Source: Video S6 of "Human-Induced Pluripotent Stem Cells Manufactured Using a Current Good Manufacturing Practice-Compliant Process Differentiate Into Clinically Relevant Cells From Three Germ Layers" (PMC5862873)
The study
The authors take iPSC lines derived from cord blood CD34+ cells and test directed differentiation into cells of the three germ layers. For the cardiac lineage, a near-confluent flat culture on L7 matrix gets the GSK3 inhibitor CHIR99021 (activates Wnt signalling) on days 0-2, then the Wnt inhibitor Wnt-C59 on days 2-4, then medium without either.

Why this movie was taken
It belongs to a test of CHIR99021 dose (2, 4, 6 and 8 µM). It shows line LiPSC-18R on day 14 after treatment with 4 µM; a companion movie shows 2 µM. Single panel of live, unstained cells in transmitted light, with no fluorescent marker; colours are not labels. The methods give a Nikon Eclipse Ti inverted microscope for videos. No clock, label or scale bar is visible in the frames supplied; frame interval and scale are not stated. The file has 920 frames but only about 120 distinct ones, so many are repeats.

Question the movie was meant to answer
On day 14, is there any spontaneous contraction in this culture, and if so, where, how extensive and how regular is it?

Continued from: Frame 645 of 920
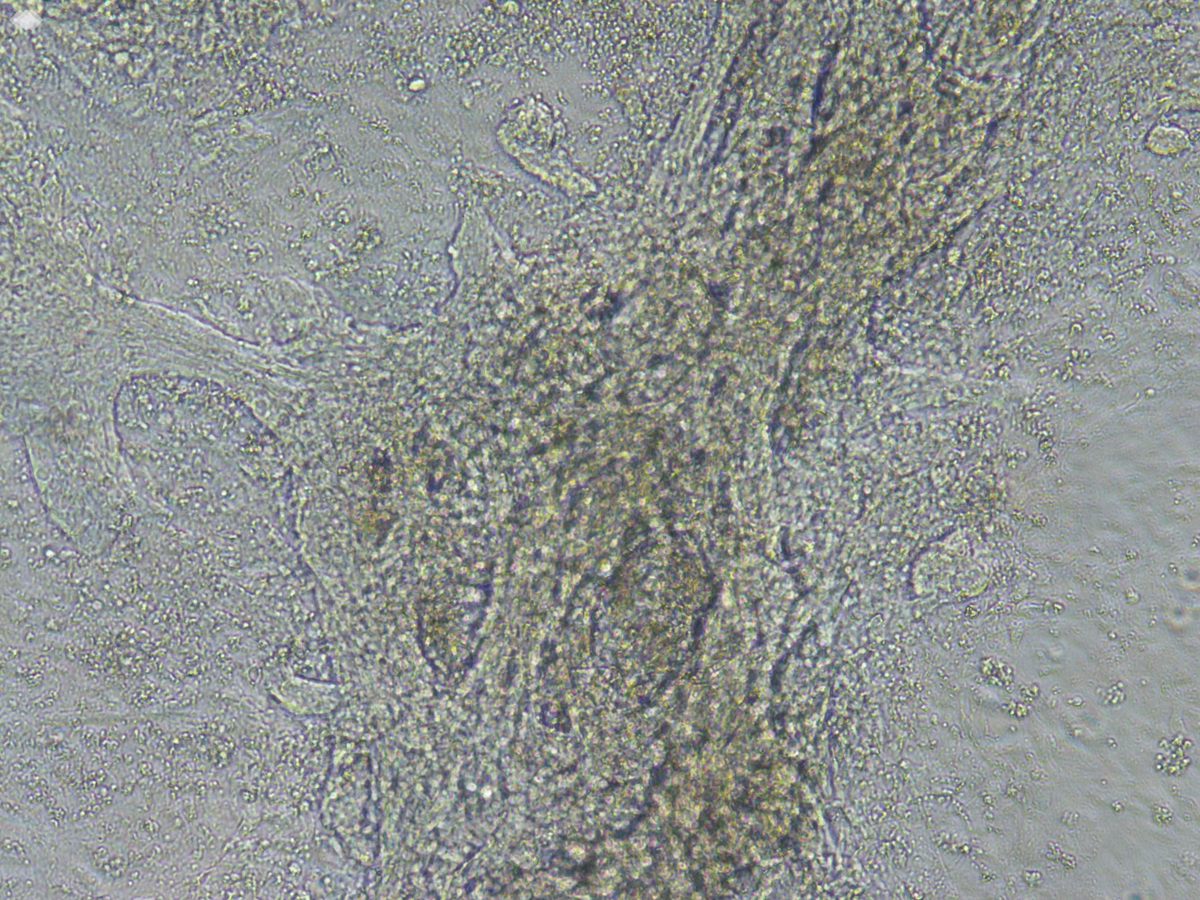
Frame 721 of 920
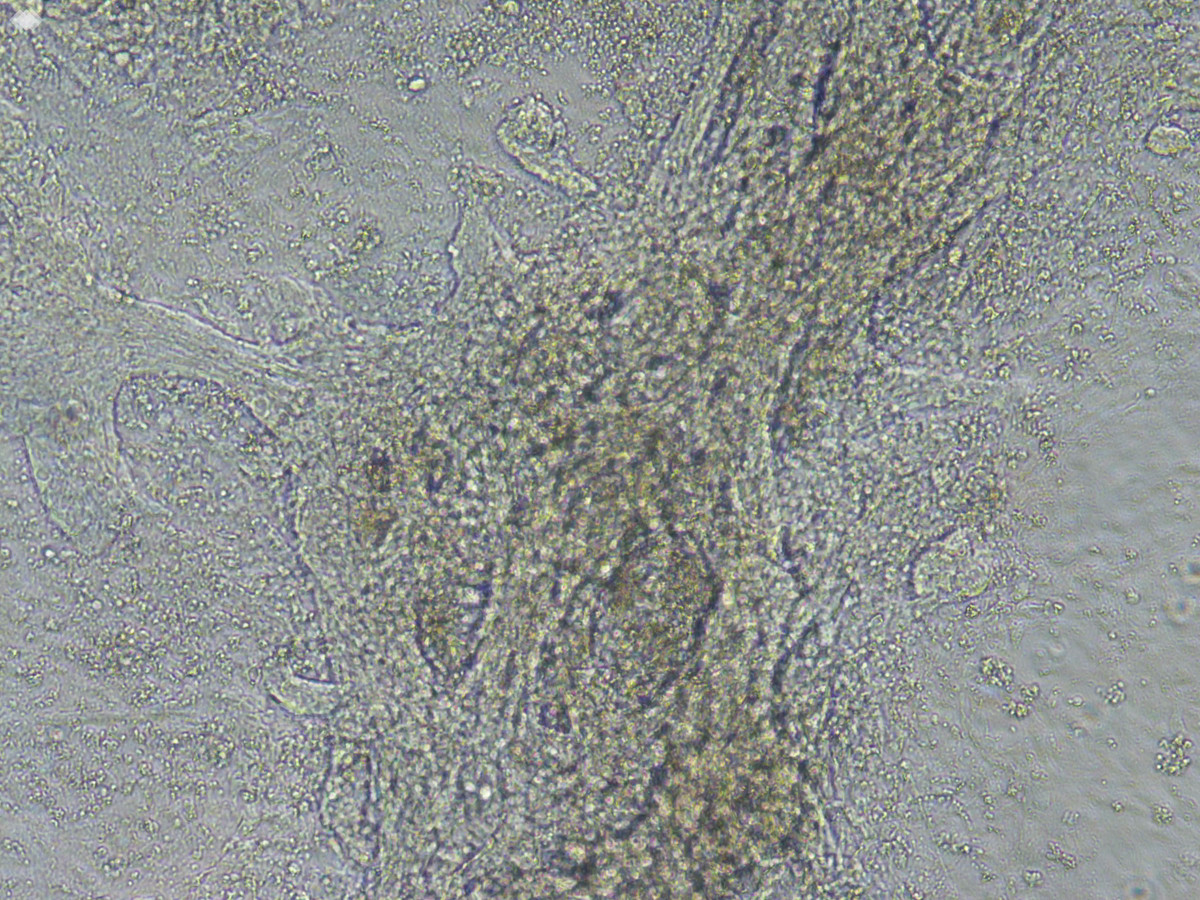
The ridge completes its relaxation and then rests. In the first third of the interval the upper arm, pockets and right flank settle back over the last third of their excursion; afterwards the bundles, both pockets, the left margin and the leftward strands stay at their resting positions. Loose particles in the medium beyond the right flank go on drifting, so this is a real pause in live footage.

If cardiomyocytes drive the ridge, their calcium is low and their sarcomeres slack while pacing cells depolarise toward threshold. Four contractions have begun roughly 185-190 frames apart, each followed by the same return and pause. The next should start at about frame 740 or slightly later. The continuing drift of the particles also argues against one beat being played repeatedly, because they should then jump back at each restart.

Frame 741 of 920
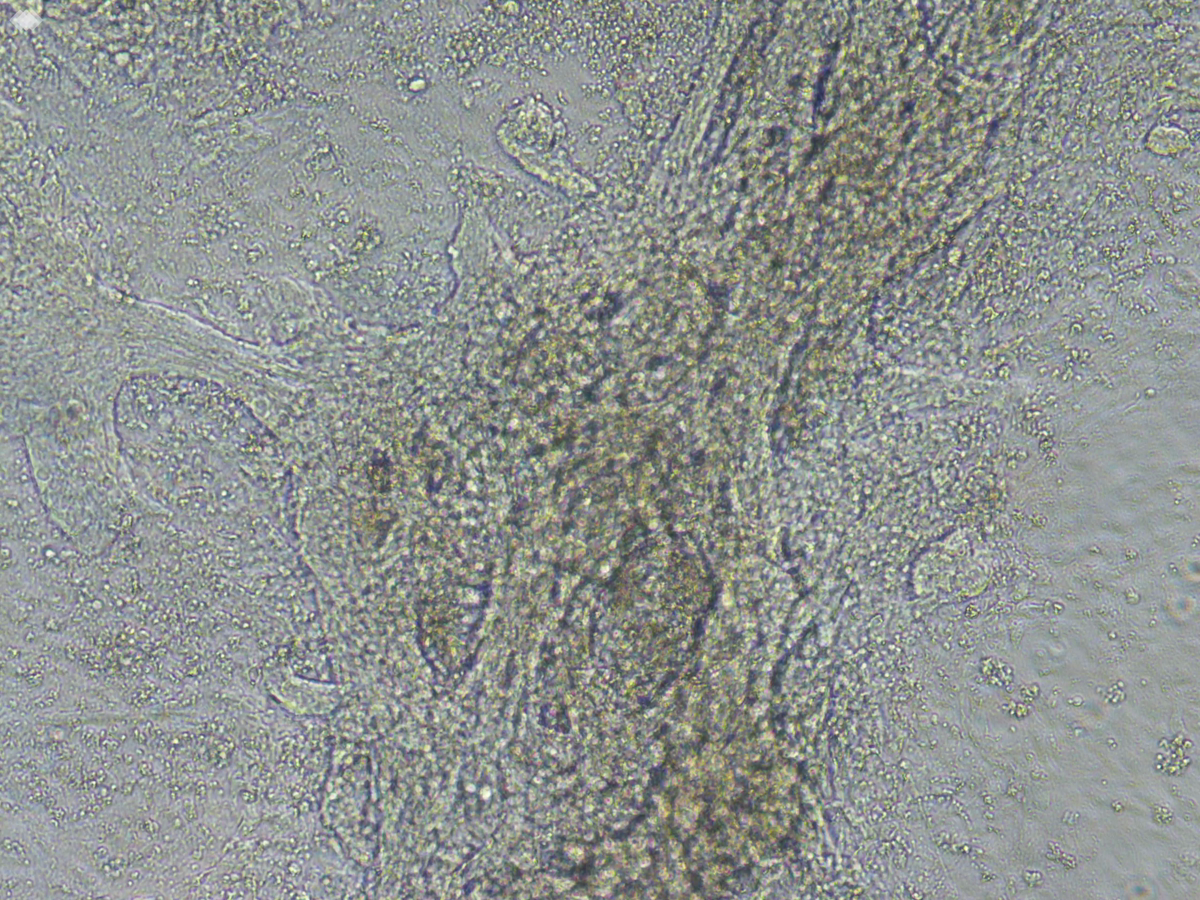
The ridge starts its fifth contraction. It rests until near the end, then the dense lower mass and right flank shift toward the core and the left margin shifts rightward, enough to sharpen the clefts beside and below the oval pocket. Only about a sixth of the usual stroke has happened: the lower mass has made about a third of its excursion, the upper arm less than a fifth, and both pockets almost none. The leftward strands are already tugged slightly.

This is the earliest stage of a beat caught so far, and it confirms that the pull begins low on the right and along the left margin before the upper arm and pockets follow. The rhythm again matches prediction. It is not one clip replayed: each recent contraction is caught at an earlier stage of its stroke, as expected when the true interval is slightly longer than eight sampled images, and particles in the medium keep drifting onward.

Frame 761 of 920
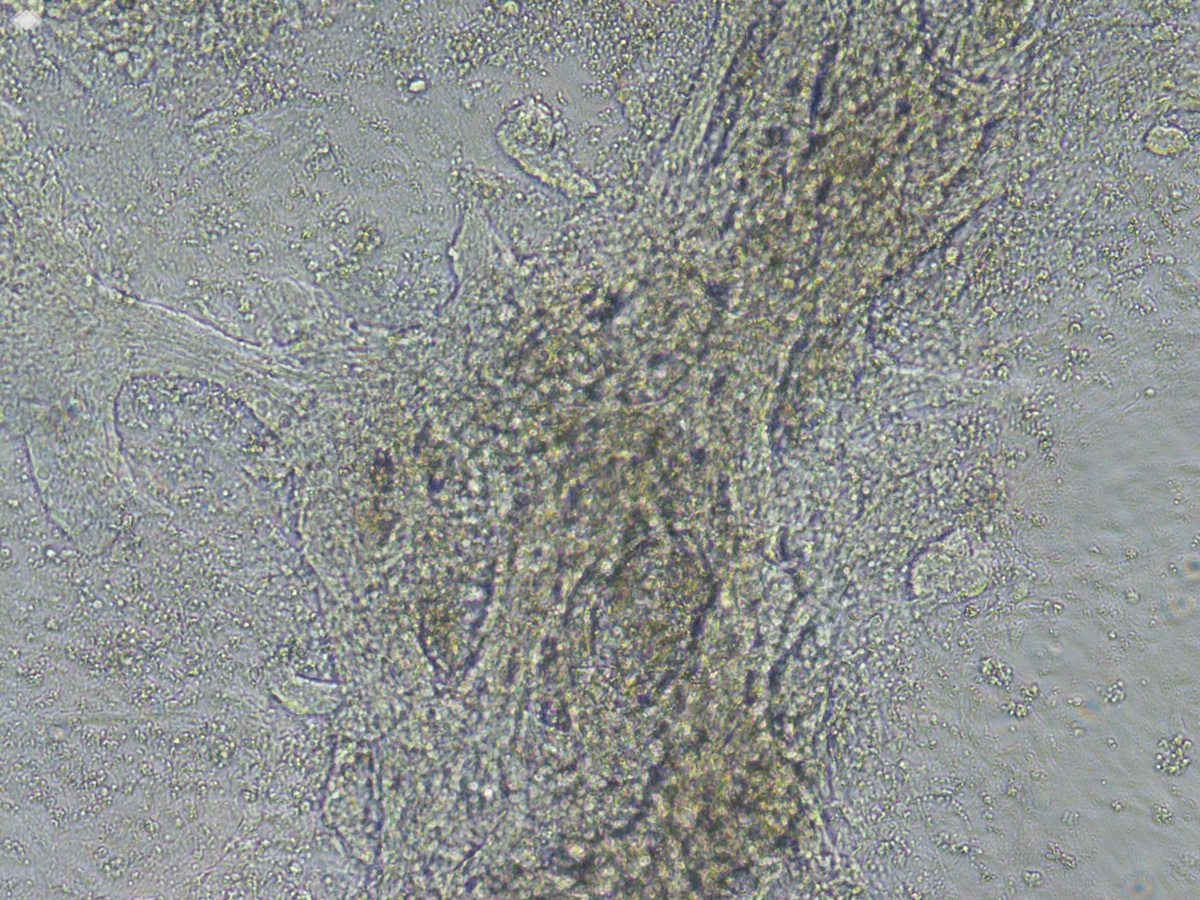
The ridge makes the main stroke of its fifth contraction. It stays in its slightly shortened state until the very end, then the upper arm is pulled strongly down and across toward the core, both pockets slide up the ridge and the left pocket inward, and the left margin and right flank close in from opposite sides. The stroke reaches over 90% of its usual size. Clefts among the bundles stand out because the tissue is compressed there, and the left pocket's notches change with it. The leftward strands are drawn toward the ridge, while cell clumps beyond the right flank hardly move.

The beat begins faintly in the lower right and left margin and then involves nearly the whole ridge within one sampled step. Coupled cardiomyocytes, excited through gap junctions, remain the likeliest explanation for such broad shortening. Its size and pattern are close to the four earlier beats.

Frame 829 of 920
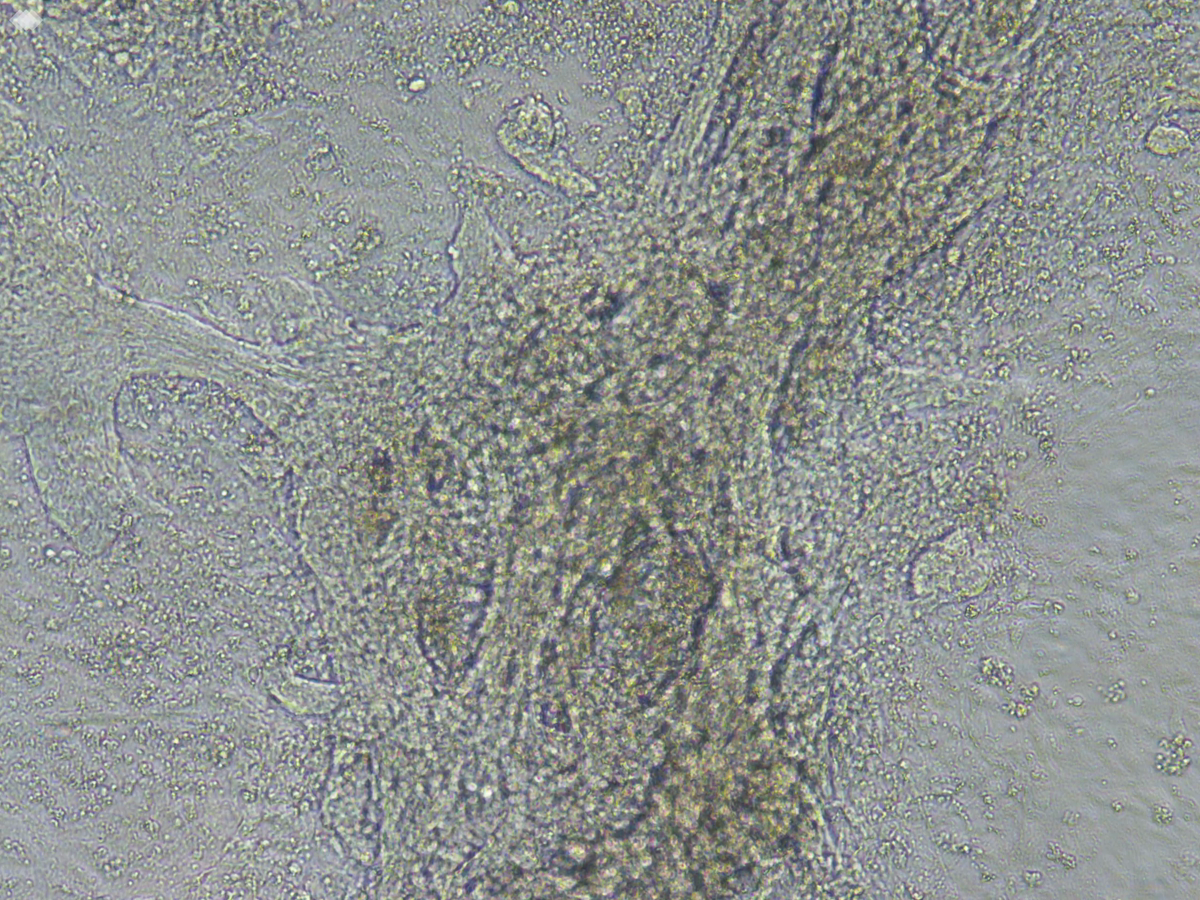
The ridge holds its fifth contraction and then relaxes by more than half. It stays near the peak through the first part of the interval; after the middle, the upper arm slides back outward, the left margin and left pocket return leftward, and the right flank returns rightward, which softens the hooked cleft. The lower mass and right flank let go first, the upper arm and pockets later, and the leftward strands slacken toward the end.

This is the fifth relaxation, and it follows the same order as the others. If cardiomyocytes drive it, calcium is being pumped back into the sarcoplasmic reticulum and stretched tissue is restoring the ridge's shape. The return is a genuine sideways movement of many structures, in opposite directions on the two sides of the ridge, so a focus change does not explain it.

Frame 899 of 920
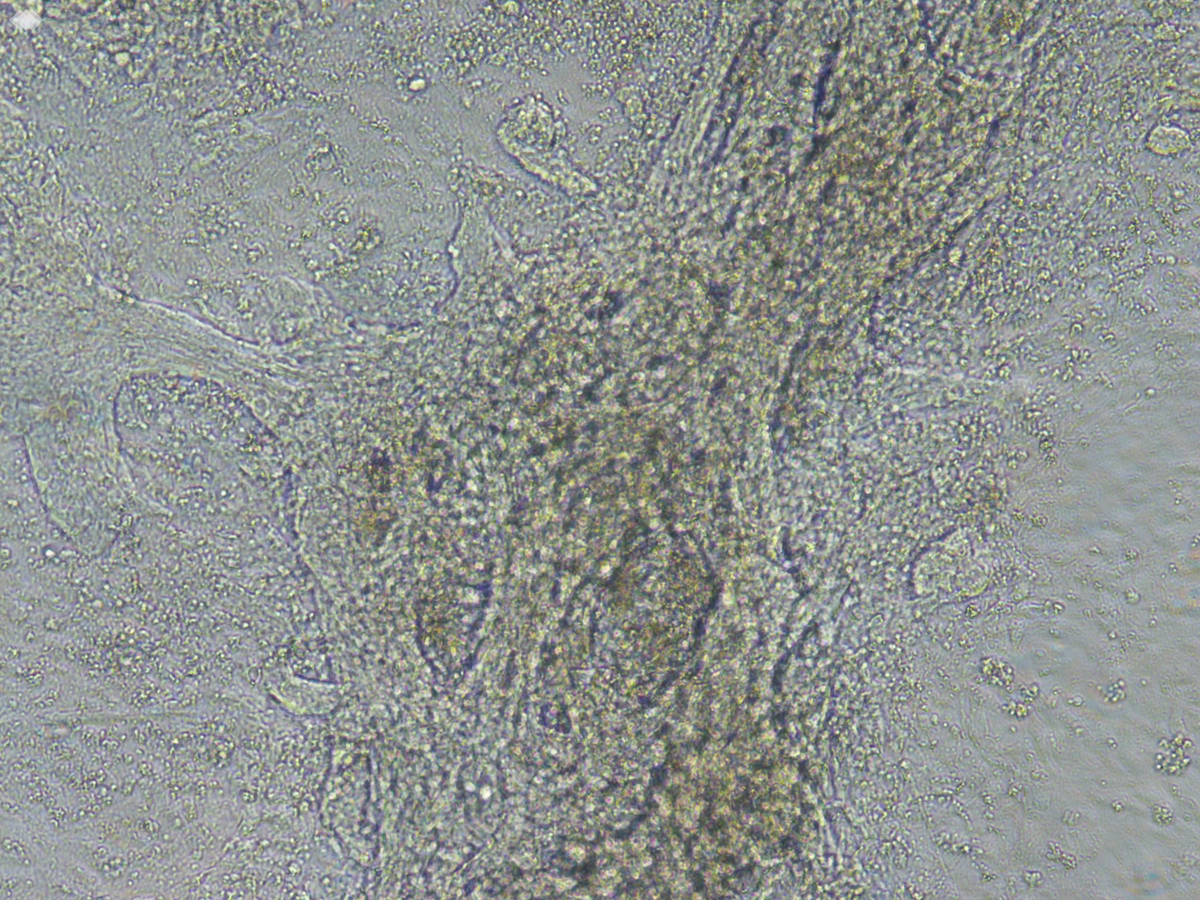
The ridge completes its fifth relaxation and rests. Over the first half of the interval the upper arm, pockets, left margin and right flank settle back over the remaining part of their excursion; then they hold their resting positions, and the leftward strands are slack. Only fine grain flickers.

The ridge has now gone through five contractions, each a fast inward stroke over one to two sampled steps, a slower return over about four, and a pause of about two to three. Half-contracted points fall about 190 frames apart and vary by only a few per cent, so the rhythm is regular. If cardiomyocytes drive it, a stable pacing group sets the interval and coupling brings the rest of the ridge along each time. The rate remains unknown without a time scale. Cardiac identity is still inferred, but no stromal behaviour would readily give such a rhythm.

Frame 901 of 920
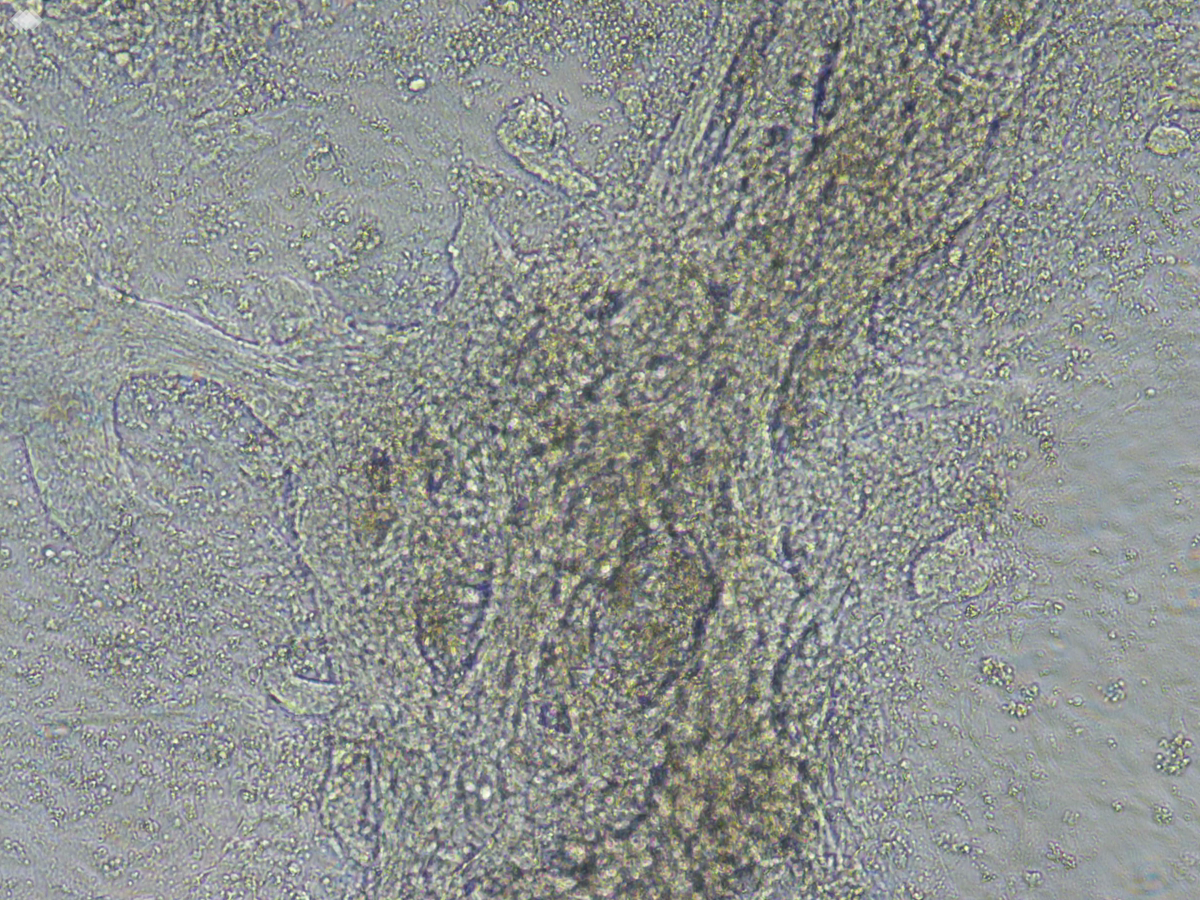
The ridge stays at rest over this very short step: the upper arm, both pockets, the right flank and the leftward strands keep their positions. Only fine grain differs, equally in thick tissue and on nearly bare ground, so this is image variation and not cell movement.

The step contains no new sampling of motion and so tests nothing about the rhythm. It leaves the ridge in the pause after its fifth beat, when cardiomyocytes would have low calcium and slack sarcomeres. At the established spacing of about 190 frames, a sixth contraction would begin close to the end of the file. The reading stands: small but regular contraction of most of the ridge, which tugs the leftward strands and hardly reaches the clumps out on the bare ground to the right.

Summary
By day 14 the culture has become a thick, multilayered ridge with aligned bundles and strands bridging to thin tissue. The ridge beats. Five contractions occur, with main strokes near frames 3-25, 185-209, 369-393, 553-577 and 737-761, and each is followed by a full return to the same resting shape. In each, the upper arm is pulled toward the core, the left margin and left pocket move rightward and the right flank and lower mass move leftward, so the tissue converges on its own axis. The stroke is small: at most about 3-4% of the oval pocket's length.

Shortening takes one to two sampled images, relaxation about four and rest about two to three. Calcium release shortening sarcomeres, spread by gap junctions and ended by calcium reuptake, is the likely mechanism, but nothing in these marker-free images reports calcium or cell type.

The beats are not one clip replayed. Particles in the medium drift onward throughout, and from the second beat to the fifth each first image catches an earlier stage of the stroke.

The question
Answered for this field. There is spontaneous contraction. It involves nearly the whole ridge, strongest in the upper arm and left pocket region; the arm and its junction with the core shrink by about 3.5% in area. The leftward strands are tugged by a fraction of that, the border of the thin sheet is stretched, and cell clumps out to the right hardly move, which rules out a stage shift. The opposed movements rule out a simple focus change.

It is regular: beats are about 190 frames apart, varying by a few per cent over five cycles. The file holds only 41 distinct captured images, about eight per beat, so the course within a beat is coarse and brief extra events could be missed. Without a time scale no rate follows. One field cannot give culture-wide extent. The companion 2 µM movie also shows recurrent movement in its dense tissue, so these two movies alone do not rank the doses.

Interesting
First, the ridge does not move all at once. In the part-contracted images (frames 553 and 737) the lower mass, right flank and left margin lead, and the upper arm and pockets follow; the lower mass and flank also release early. The order is clear, its cause is not: it could be conduction, or strong regions shortening before weaker ones. In other iPSC-derived cardiac sheets, contraction started at several sites although excitation came from one region (PMC7511828). Fast calcium imaging would locate the pacing site.

Second, the leftward strands and the tissue bordering the left margin move with the ridge but less, and that border lengthens as the ridge shortens. They are probably passive and dragged, though weakly contracting cells are possible. Staining for troponin T, vimentin and connexin 43, with local calcium imaging, would separate these.

Third, the two pockets are carried up the ridge late in each stroke and return with their outlines intact. They could be lumens, gaps or compact aggregates of another lineage; that they are carried passively is a guess. Confocal sections with nuclear, actin, endothelial and epithelial markers would identify them.

